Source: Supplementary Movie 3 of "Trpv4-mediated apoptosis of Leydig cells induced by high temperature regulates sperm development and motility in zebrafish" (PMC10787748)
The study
The authors keep adult male zebrafish at normal or high water temperature and examine the testes, the sperm and the offspring. They compare normal fish with mutants lacking Trpv4, a temperature-sensitive ion channel, made with CRISPR-Cas9 (8 bp deletion in exon 2).

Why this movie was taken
It is one of four short movies of sperm motility, covering Trpv4 +/+ and Trpv4 -/- males at 29 °C or 34 °C (1 day of exposure in the 34 °C group). This one is Trpv4 -/- at 29 °C, the mutant at the control temperature. Testes were diluted in fetal bovine serum and the sperm activated with an equal volume of breeding water just before recording. Phase-contrast images were taken with a ×10 objective on an SI8000 cell motion system; the methods give 3 s at 300 frames per second. There is a single panel. The colours are a computed motility heat map, not a stain: red is high motility, light blue low; purple is not explained. No clock or scale bar is visible in the frames seen; the playback rate relative to real time is not stated.

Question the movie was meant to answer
How much do sperm from Trpv4 -/- males move at the control temperature, as a baseline for comparison with the other genotype and temperature?

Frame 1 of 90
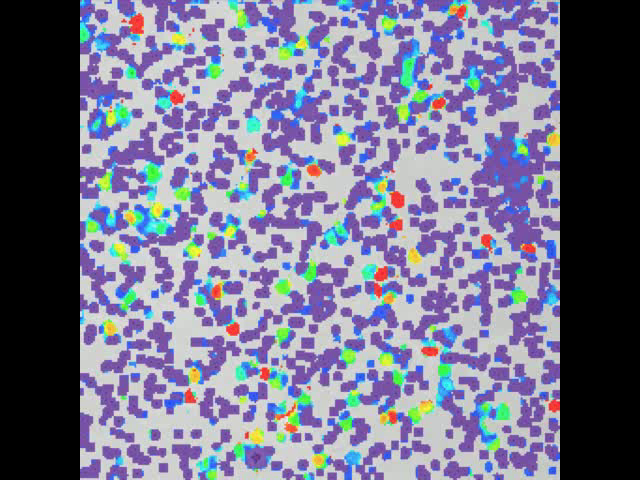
Zebrafish sperm, mixed with other cells from the diluted testis, have just met breeding water. Each sperm has a small head, a midpiece with mitochondria, and a single flagellum bent by ATP-driven dynein. In other work, sperm of freshwater fish stay still at the K+ level and osmolality of the seminal fluid and switch on when these fall: ion fluxes raise internal Ca2+, the flagellum beats, and motility lasts at most a few minutes (PMC4749565), with its peak often only 5-20 s long (PMC10386169). Here, equal parts serum and water probably give a moderate osmotic drop.

Trpv4 is a Ca2+-permeable channel that responds to warmth and, in other cells, to swelling, so it could act in the sperm itself or earlier, in the testis. Teleosts lack CatSper, the main sperm Ca2+ channel of mammals (PMC4749565), so other Ca2+ routes matter. These males lack Trpv4, and 29 °C sets the mutant baseline against which heat can be judged.

Motility is already uneven. A scattered minority of cells, about two dozen spots, scores high, often right beside low-scoring ones, so sperm without Trpv4 can evidently still move. Most objects carry the map's unexplained lowest-looking code, probably little or no movement; they may be unactivated, spent or dead sperm, or immature germ cells. The large clump near one edge is mostly in this class, perhaps aggregated cells or testis tissue. One frame cannot separate swimming from beating in place or drift.

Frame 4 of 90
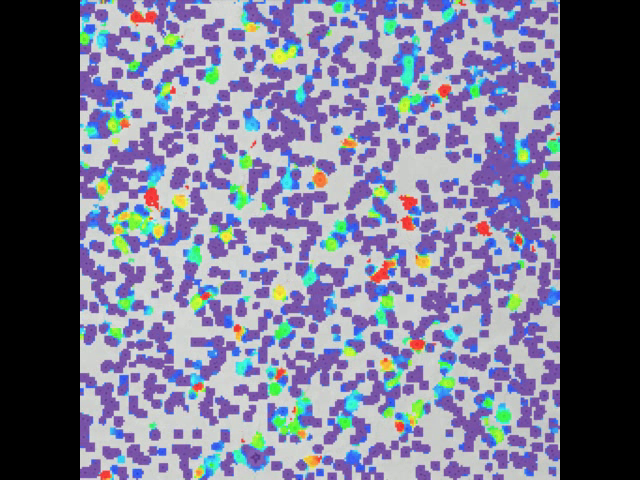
The fastest-scoring Trpv4-/- sperm are propelling themselves, since they advance by roughly the width of their marked spots in different directions. In the open area beside the clump, two sperm move toward it while two others below it head obliquely another way. Low-scoring cells between them keep their places, so bulk flow cannot explain the motion. This answers what the first frame left open: at least some mutants swim, so flagellar propulsion does not strictly require Trpv4 at 29 °C.

Individual scores rise and fall within this short interval, including in one of those open-area swimmers. The flagellum probably swings the head from side to side with each beat, so a momentary score mixes wobble with forward travel and need not mean that activation is being gained or lost. An intermediate-scoring spot at the clump's edge shifts by about half its width, perhaps a sperm swimming slowly or held back by its neighbours.

Most cells remain in the lowest-looking class, with no clear recruitment or loss of movers.

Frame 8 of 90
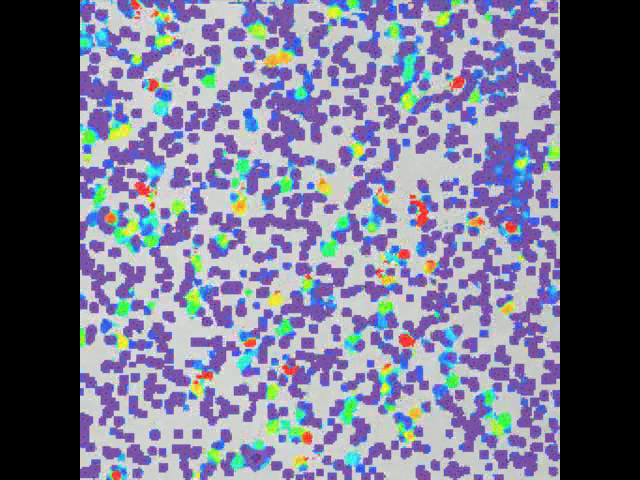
The active Trpv4-/- sperm keep swimming, and their paths now cross and separate, which suits cells each driven by its own flagellum. In the open area beside the clump, the two fast sperm advance side by side and close the gap until their marked areas join, though that need not mean contact. Just below, a joined high-scoring patch resolves into two, probably sperm that overlapped and are now parting.

A neighbouring sperm holds a steady oblique course while its score rises and then falls, which strengthens the view that the score follows beat and wobble as well as travel. Its persistence suggests that dynein is still well supplied with ATP.

The intermediate-scoring cell in the clump keeps shifting along it, more slowly than the high scorers, so it is swimming, with a weaker beat or some hindrance from the packed cells. Scores around it also rise, perhaps because beating flagella jostle packed cells, but this is too brief to call activation. Most other cells stay in place.

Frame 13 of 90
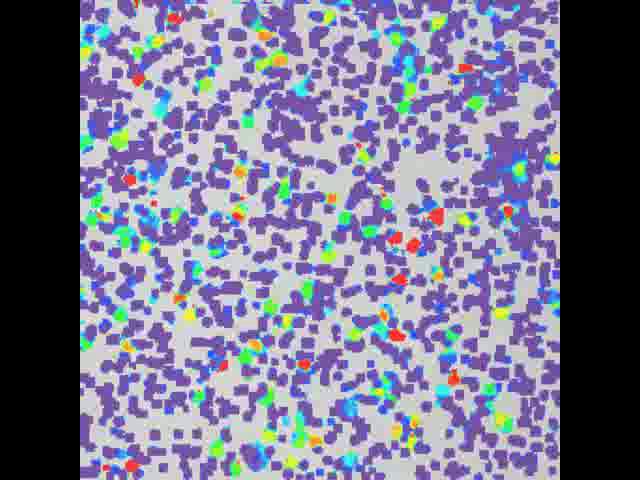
Individual Trpv4-/- sperm keep up directional swimming, so their flagella are probably still producing steady thrust without obvious exhaustion. Far from the clump, one fast sperm pulls clear of a lower-scoring neighbour that barely moves, and other fast sperm hold their own headings. A patch nearby also resolves into two cells, one moving off as its score climbs and then eases.

In the open area, the joined pair becomes one compact high-scoring mark that shifts toward the clump, while a sperm beside the clump moves away with a falling score. The two may still overlap, so the merging is not evidence of adhesion.

Scores spread through the clump subside, leaving one slowly creeping cell. That supports brief jostling over lasting activation. Elsewhere one spot rises to a high score almost in place, perhaps stronger beating or a turn, but too recently to call recruitment. Most cells remain still.

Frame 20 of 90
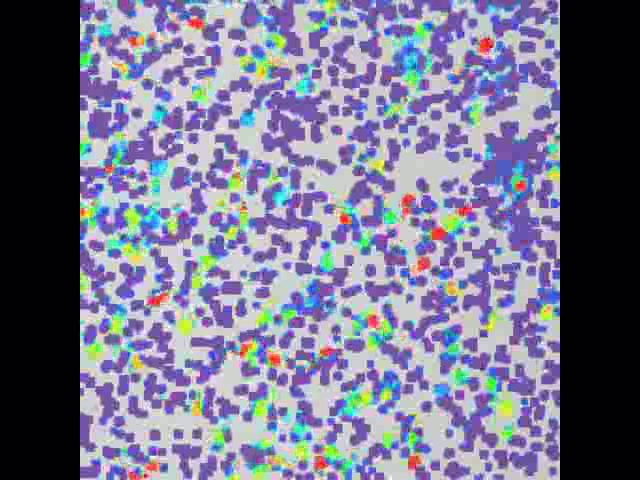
Trpv4-/- sperm continue to swim on independent courses. Beside the clump, two fast neighbours separate, one turning from its partner while the other heads toward the clump; a third sperm keeps its oblique course as its score dips and recovers. Dynein-driven bending of the flagellum is therefore still giving net thrust without Trpv4, and the persistent headings suggest a nearly symmetric beat. In other work on zebrafish sperm, releasing Ca2+ inside the cell makes the beat more asymmetric and bends a gently curved path into tight arcs and then spinning (PMC4749565). These cells' Ca2+ may therefore be moderate, though it is not measured here.

A fast sperm from the clump's lower edge travels along it until its mark joins that of the slow-moving cell. It probably passes over or under the packed cells, so the clump does not trap every sperm.

Intermediate scores spread in patches elsewhere, but image blockiness blurs them, so they do not establish new activation. Most objects still hold their places.

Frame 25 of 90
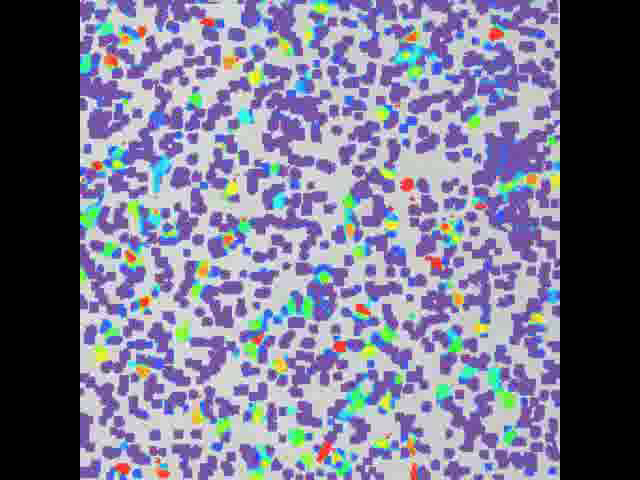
The swimming Trpv4-/- sperm keep their own courses, but they no longer all perform alike, probably because thrust or freedom to move differs from cell to cell. In the open area beside the clump, one sperm continues on a nearly straight path with its score still high, and another advances steadily toward the clump. A third, lying between them, shortens its advance as its score falls. It may be beating more weakly, touching a neighbour or leaving focus; one decline does not show exhaustion.

Within the clump, the high-scoring mark stretches and shifts toward the outer side as its score drops, leaving an intermediate-scoring band behind. This supports a sperm passing over or under packed cells, with some jostling.

Elsewhere, two intermediate-scoring cells rise with little travel, as expected of flagella beating while the head is held, though turning could also raise the score. The broad patches resolve into separate spots as the image sharpens, so neither activation nor loss is shown. Most cells remain still.

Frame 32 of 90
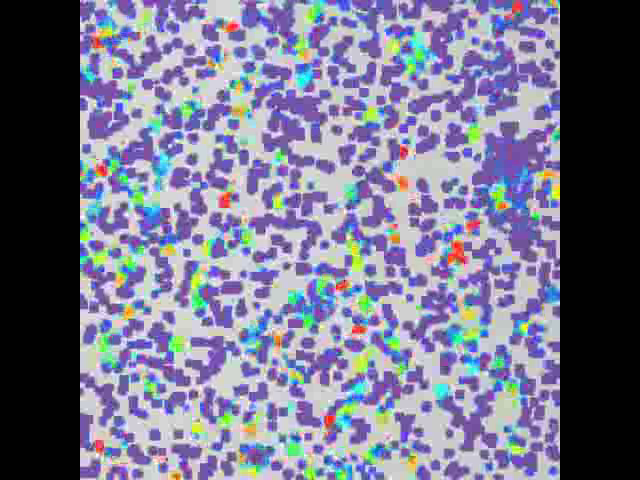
Trpv4-/- sperm keep converting flagellar beating into travel, and one that seemed to be weakening recovers. The sperm in the open area beside the clump, probably the one whose score and advance fell earlier, now heads toward the clump with a high score. This argues against exhaustion and suits a brief hindrance or change in beat. Another follows behind it, while the fast sperm farther into the open area moves steadily away and crosses the path of an oncoming neighbour whose score is rising.

A sperm that was approaching the clump reaches its edge, then stops advancing as its score becomes mixed. It is probably meeting packed cells, although turning could look the same. The mark already inside continues toward the outer side, supporting passage over or under the clump.

Away from the clump, two fast sperm draw past each other on opposing oblique courses, each holding its score. Elsewhere, one spot peaks briefly almost in place, so high score alone is not progress. Most cells stay put.

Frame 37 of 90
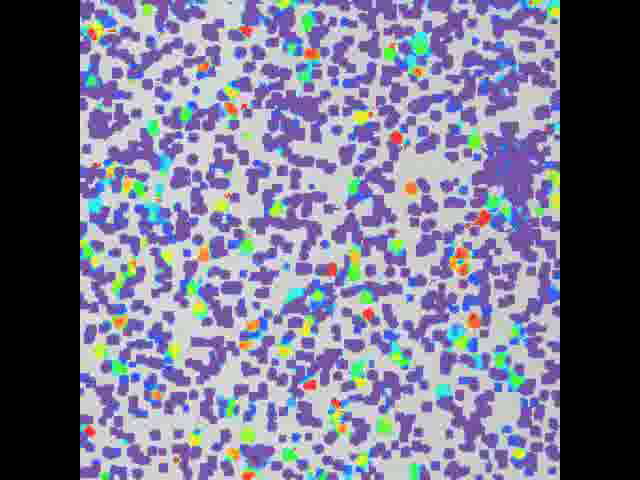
Trpv4-/- sperm still turn their beating into travel, but two sperm near the clump now differ in how much progress they make. The leading one keeps advancing toward the clump's edge with a high score. The one behind it stops following: its patch dips in score, then recovers as a small ring almost in place. It may be turning in a tight circle, which a more asymmetric, higher-Ca2+ beat would produce, but two overlapping sperm or a blocked cell wobbling could look the same.

In the open area, the two sperm that crossed draw apart on opposite courses, one dipping in score and recovering, so the encounter did not trap either. Farther from the clump, two other fast sperm diverge while moving the same general way.

The active mark that had been crossing the clump scores only intermediate now, but it keeps shifting outward until it lies beyond the packed cells. This further supports passage over or under the clump, although its earlier overlap with the slow cell leaves its identity uncertain. Most other cells remain still, with no general decline in swimming.

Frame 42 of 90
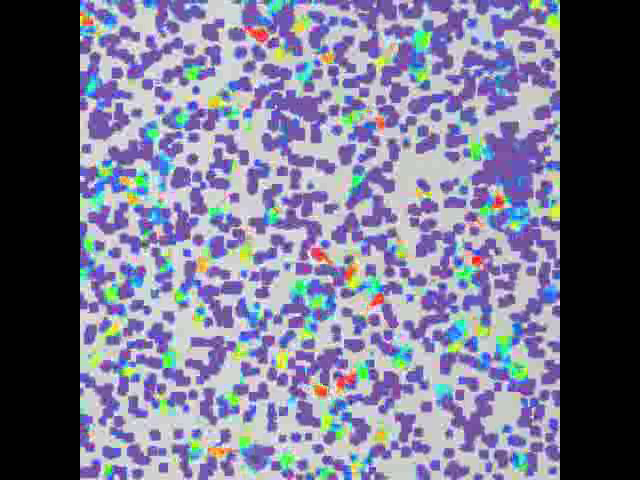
The ring near the clump now opens into two parts, so two overlapping *Trpv4*-/- sperm fit better than one turning in a tight circle. A high-scoring sperm shifts toward the clump's side while an intermediate-scoring patch stays behind it. This removes my main hint of a strongly asymmetric, high-Ca2+ beat.

The leading sperm reaches the clump's edge, where its patch breaks into intermediate scores before a high score returns deeper along that edge. The mark advances at an even pace through the dip, so if this is the same cell its flagellum kept working, and packed cells or an overlapping neighbour probably hid its head rather than held it back.

In the open area, the outbound sperm keeps its course and score, while the one it crossed moves on more slowly toward the clump and weakens; hindrance, turning or loss of focus could explain that. Farther away, two fast sperm come close and continue on different headings, and another cell peaks almost in place, then subsides. Swimming therefore varies between cells, without a general decline; most cells stay put.

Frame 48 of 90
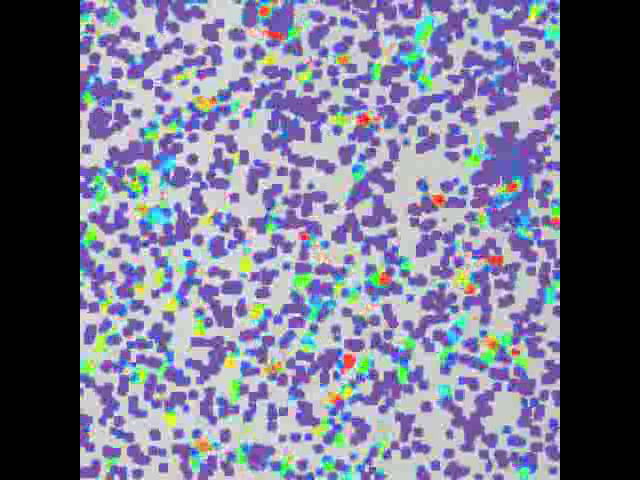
The *Trpv4*-/- sperm still turn beating into travel, and crowding costs the fastest of them little. The pair that opened from the ring below the clump now separates fully: one sperm keeps moving outward with a high score, while a second high-scoring spot appears in the patch it left and heads off almost at right angles. Two independent headings strengthen the reading of two sperm. The sperm at the clump's edge keeps a high score and advances deeper about as fast as it swam outside, so it probably passes over or under the packed cells rather than pushing between them.

In the open area, the sperm that had weakened regains a high score and quickens toward the clump, so its dip was probably brief hindrance, wobble or loss of focus rather than ATP running out. Its outbound counterpart holds course.

Farther off, two neighbouring fast sperm diverge, one losing score as it advances slowly. Most other cells stay put, with no general decline.

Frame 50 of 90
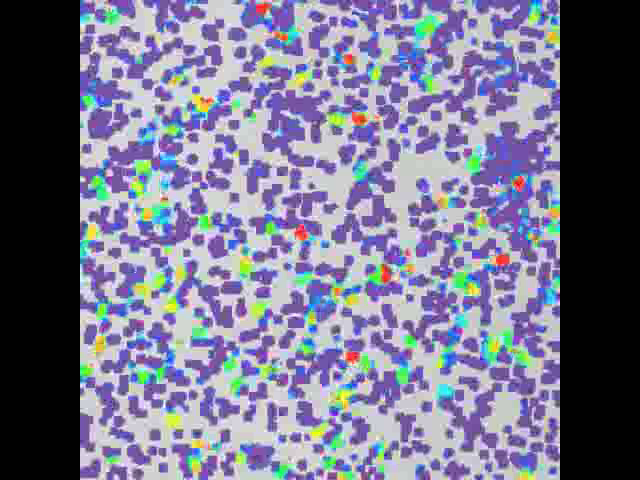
Scores now differ between *Trpv4*-/- sperm that were all high a moment ago. Of the pair that separated below the clump, one keeps its high score and straight course, while its partner drops to an intermediate score and barely advances. The open-area sperm heading for the clump likewise loses score, though it moves on toward the clump. By contrast, the sperm in the clump takes a full step deeper along its oblique course as a compact high-scoring spot, so packed cells neither stop nor slow it.

If the 90 frames span the whole 3 s recording, this interval is under 0.1 s, only a few beats at the tens of hertz known from freshly activated fish sperm. ATP depletion is unlikely to act so fast and selectively. Changes in head wobble, focus or contact with neighbours fit better, especially as the open-area cell dipped and recovered before.

Farther away, other fast sperm hold separate headings. Most cells stay put, with no general decline.

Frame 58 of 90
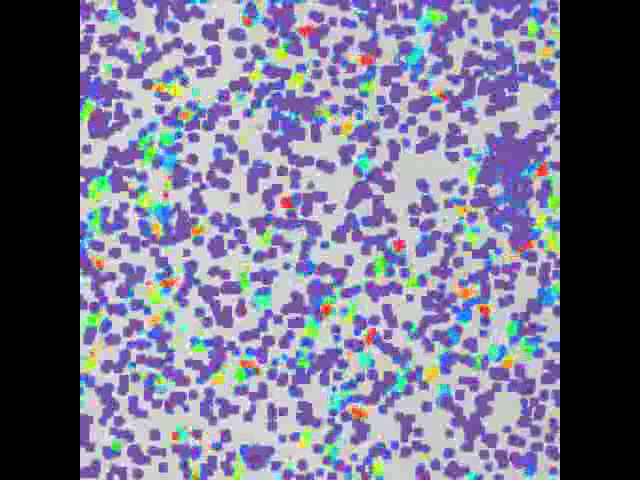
Two *Trpv4*-/- sperm that had lost score recover while still advancing, so their flagella were not running down. Below the clump, the weakened partner regains a high score and heads away from the sperm it separated from, while another spot rises behind it, probably a third cell that had overlapped it. The cell swimming toward the clump briefly peaks again, then eases, without a break in its travel. Both dips fit wobble, overlap or loss of focus better than ATP depletion.

The sperm in the clump keeps a high score and a steady pace as it reaches the outer margin, the strongest support so far for passage over or under the packed cells rather than trapping. The other member of the pair reaches the clump's lower edge, where it converges with a second sperm coming along that edge; their marks meet and look like one stretched spot.

Sperm in less crowded places advance steadily on nearly straight paths, as expected of a fairly symmetric beat. More spots score high than before, but many already scored intermediate, so this does not establish recruitment. Most cells stay put.

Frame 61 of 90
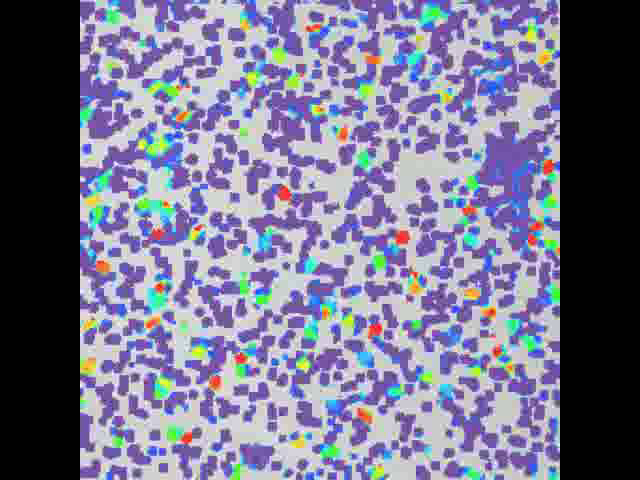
The *Trpv4*-/- sperm keep swimming on their own headings, and the flagella near the clump still deliver thrust among crowded cells. The sperm at the clump's outer margin moves farther outward without losing score, a little more support for passage over or under the packed cells. At the lower edge, the stretched mark divides into two high-scoring spots again, as expected of two sperm that met and draw apart. The cell swimming toward the clump regains a high score as it moves on, again favouring wobble, overlap or focus over exhaustion.

Below the clump, the recovered partner moves on and the spot behind it shifts the same way as a separate mark, strengthening the case for a third sperm. In less crowded places, several fast sperm advance steadily. A few other spots rise to high scores, but the image sharpens at the same moment, so recruitment remains unproven. Most cells stay put.

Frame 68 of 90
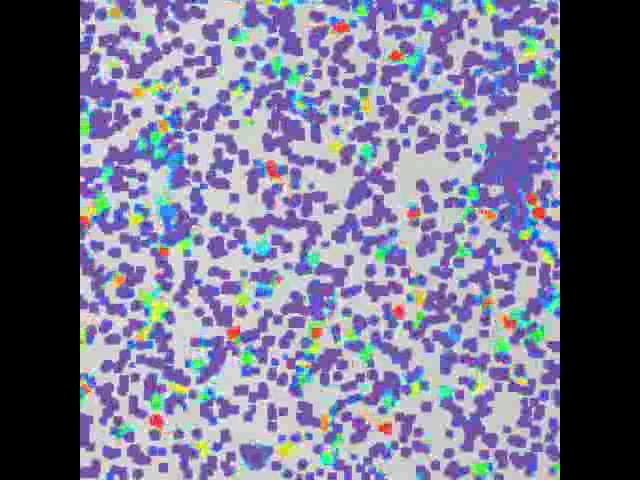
The *Trpv4*-/- sperm keep swimming under their own power, and the one at the clump's outer margin keeps its high score until it leaves the view. That is more support for passage past the packed cells, though it can no longer be followed. The two sperm at the clump's lower edge now part: one drops to an intermediate score and heads toward the clump's lower tip, while the other turns up along the outer margin with a high score. There it nears an intermediate-scoring cell arriving from outside the clump, which rises to a high score, so the fast pair now seen is partly a new pairing. The cell swimming toward the clump loses score, peaks again and dims once more at the edge, while its travel stays even.

Below the clump, the recovered partner and the spot behind it move the same way while staying apart, which further supports a third sperm rather than a trail. Far from the clump, two close neighbours diverge, one rising to a high score while the other drops to intermediate; an isolated fast sperm also drops and slows. Such opposite changes probably reflect beat, obstruction or focus in single cells, since shared ATP exhaustion should lower most scores together. Other fast sperm hold straight courses, and most cells stay put.

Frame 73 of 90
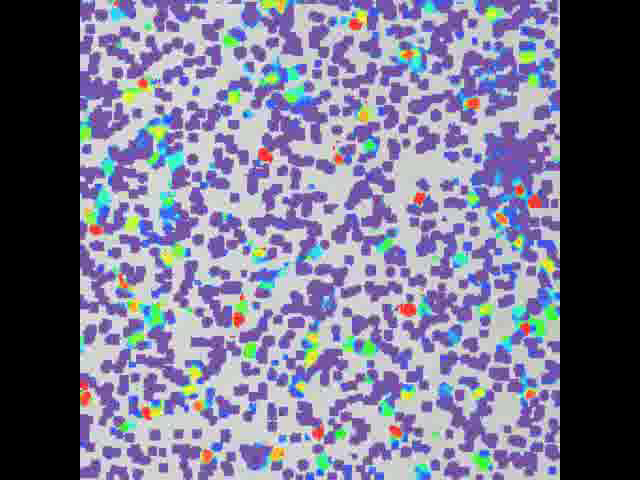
The flagella of the *Trpv4*-/- sperm keep driving travel where cells are packed. At the clump's outer margin, the two high-scoring sperm draw into one stretched mark, then separate again, both deeper among the packed cells, as expected of two cells overlapping in passing. The cell swimming toward the clump also crosses its edge as a more compact, high-scoring mark at its former pace, so packed cells do not visibly slow it.

In the open area, another fast sperm holds a nearly straight course, as several do farther away. Below it, one sperm drops to an intermediate score, then recovers after only a short advance, again suggesting wobble or hindrance.

Beside the clump, a slow swimmer that had scored intermediate rises to a high score while its travel changes little. The rise begins before the image sharpens, so stronger beating or head wobble is plausible, but this cell was already moving and does not show recruitment of still sperm. Most cells stay put.

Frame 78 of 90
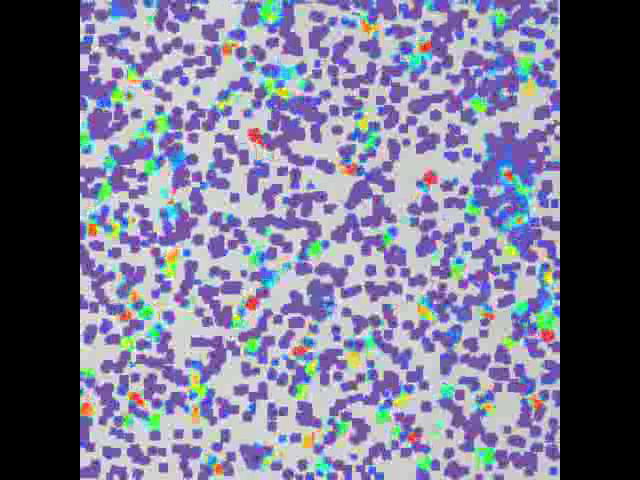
The two *Trpv4*-/- sperm deep in the clump now score differently although both keep moving. The leading sperm keeps a high score as it pushes farther in. Its partner drops early to an intermediate score but follows at a similar pace, until the two are joined by a trailing band in which it can no longer be picked out. The sperm that entered at the edge also moves inward as fast as it approached, its score mixed, perhaps because neighbouring cells partly hide its head.

The open-area sperm holds its score and heading, and several distant sperm advance just as steadily, which argues against failing ATP supply. Below it, the cell that dipped earlier loses score, regains it, then eases again while moving only a short way. Near the clump another cell peaks and subsides with little travel, more evidence that a momentary score includes wobble.

The cell above the open area that had just risen falls back to an intermediate score while its slow travel continues, and others rise. Most cells stay put.

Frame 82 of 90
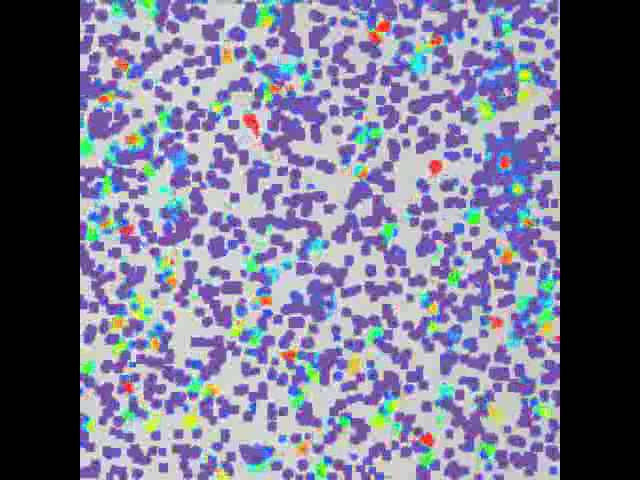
The *Trpv4*-/- sperm inside the clump are still being driven by their own flagella, but no longer equally. The leader pushes deeper at a steady pace as a compact, high-scoring spot. The band behind it gives way to a separate intermediate spot, probably the partner, which hardly advances and may be held by packed cells. The sperm that entered at the edge peaks, then eases as it shifts toward the outer side, again fitting passage over or under packed cells.

The open-area sperm holds its course and score, as does another below the clump. Near that one, a patch peaks and then breaks into two intermediate spots, probably overlapping sperm separating. A neighbour flares and subsides with little travel, suggesting wobble. At the clump's lower tip, a slower sperm swims out on a smooth course as its score rises, so that rise comes with real travel.

Farther away, some sperm advance with steady scores while others weaken. These mixed changes still do not suggest a general decline, and most cells stay put.

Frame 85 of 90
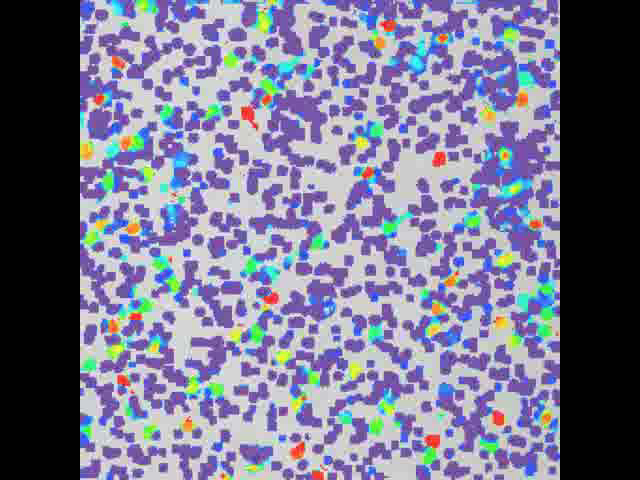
The *Trpv4*-/- sperm in the clump still differ in progress, over an interval that holds only one new image, probably under 0.1 s. The leader takes a full step deeper although its high score shrinks to a small core ringed by lower ones, so score and travel come apart here. Its partner hardly advances and stretches into an intermediate band, perhaps a head swinging against packed neighbours or overlapping another cell. The sperm that entered at the edge regains a compact high score while moving toward the outer side, more support for passage over or under the clump.

The open-area sperm keeps its course and score. Far from the clump, another fast sperm advances with a narrow trail behind it, probably part of its recent path rather than a resolved flagellum.

Below the clump, one cell climbs to a high score while moving only a little, whereas a more distant one falls to intermediate. The image sharpens too, so new activation is not shown. These opposite changes still argue against shared ATP exhaustion, and most cells stay put.

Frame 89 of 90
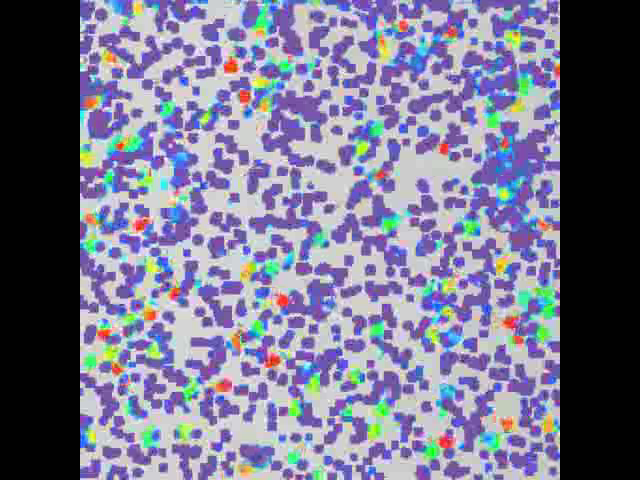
The *Trpv4*-/- sperm end the recording still swimming, and crowding looks at most like a passing hindrance. The leader in the clump regains a compact high score and keeps its pace toward the clump's far end, so its shrunken core was not failure. Its partner's band resolves into one intermediate spot at the band's advancing end, so that sperm has moved on after its pause. The sperm that entered at the edge keeps moving outward but weakens.

The open-area sperm keeps its score and heading, and another enters that space. Below the clump, three cells dip together and partly recover almost in place, while two nearby cells rise to high scores, one advancing. Farther away, some sperm gain score and two drop to intermediate, so no shared decline appears.

A minority of mutant sperm therefore swim persistently at 29 °C without Trpv4, while most cells stay put. Whether that is normal needs the wild-type movie, and if this is only 3 s, it cannot show how long their ATP lasts.

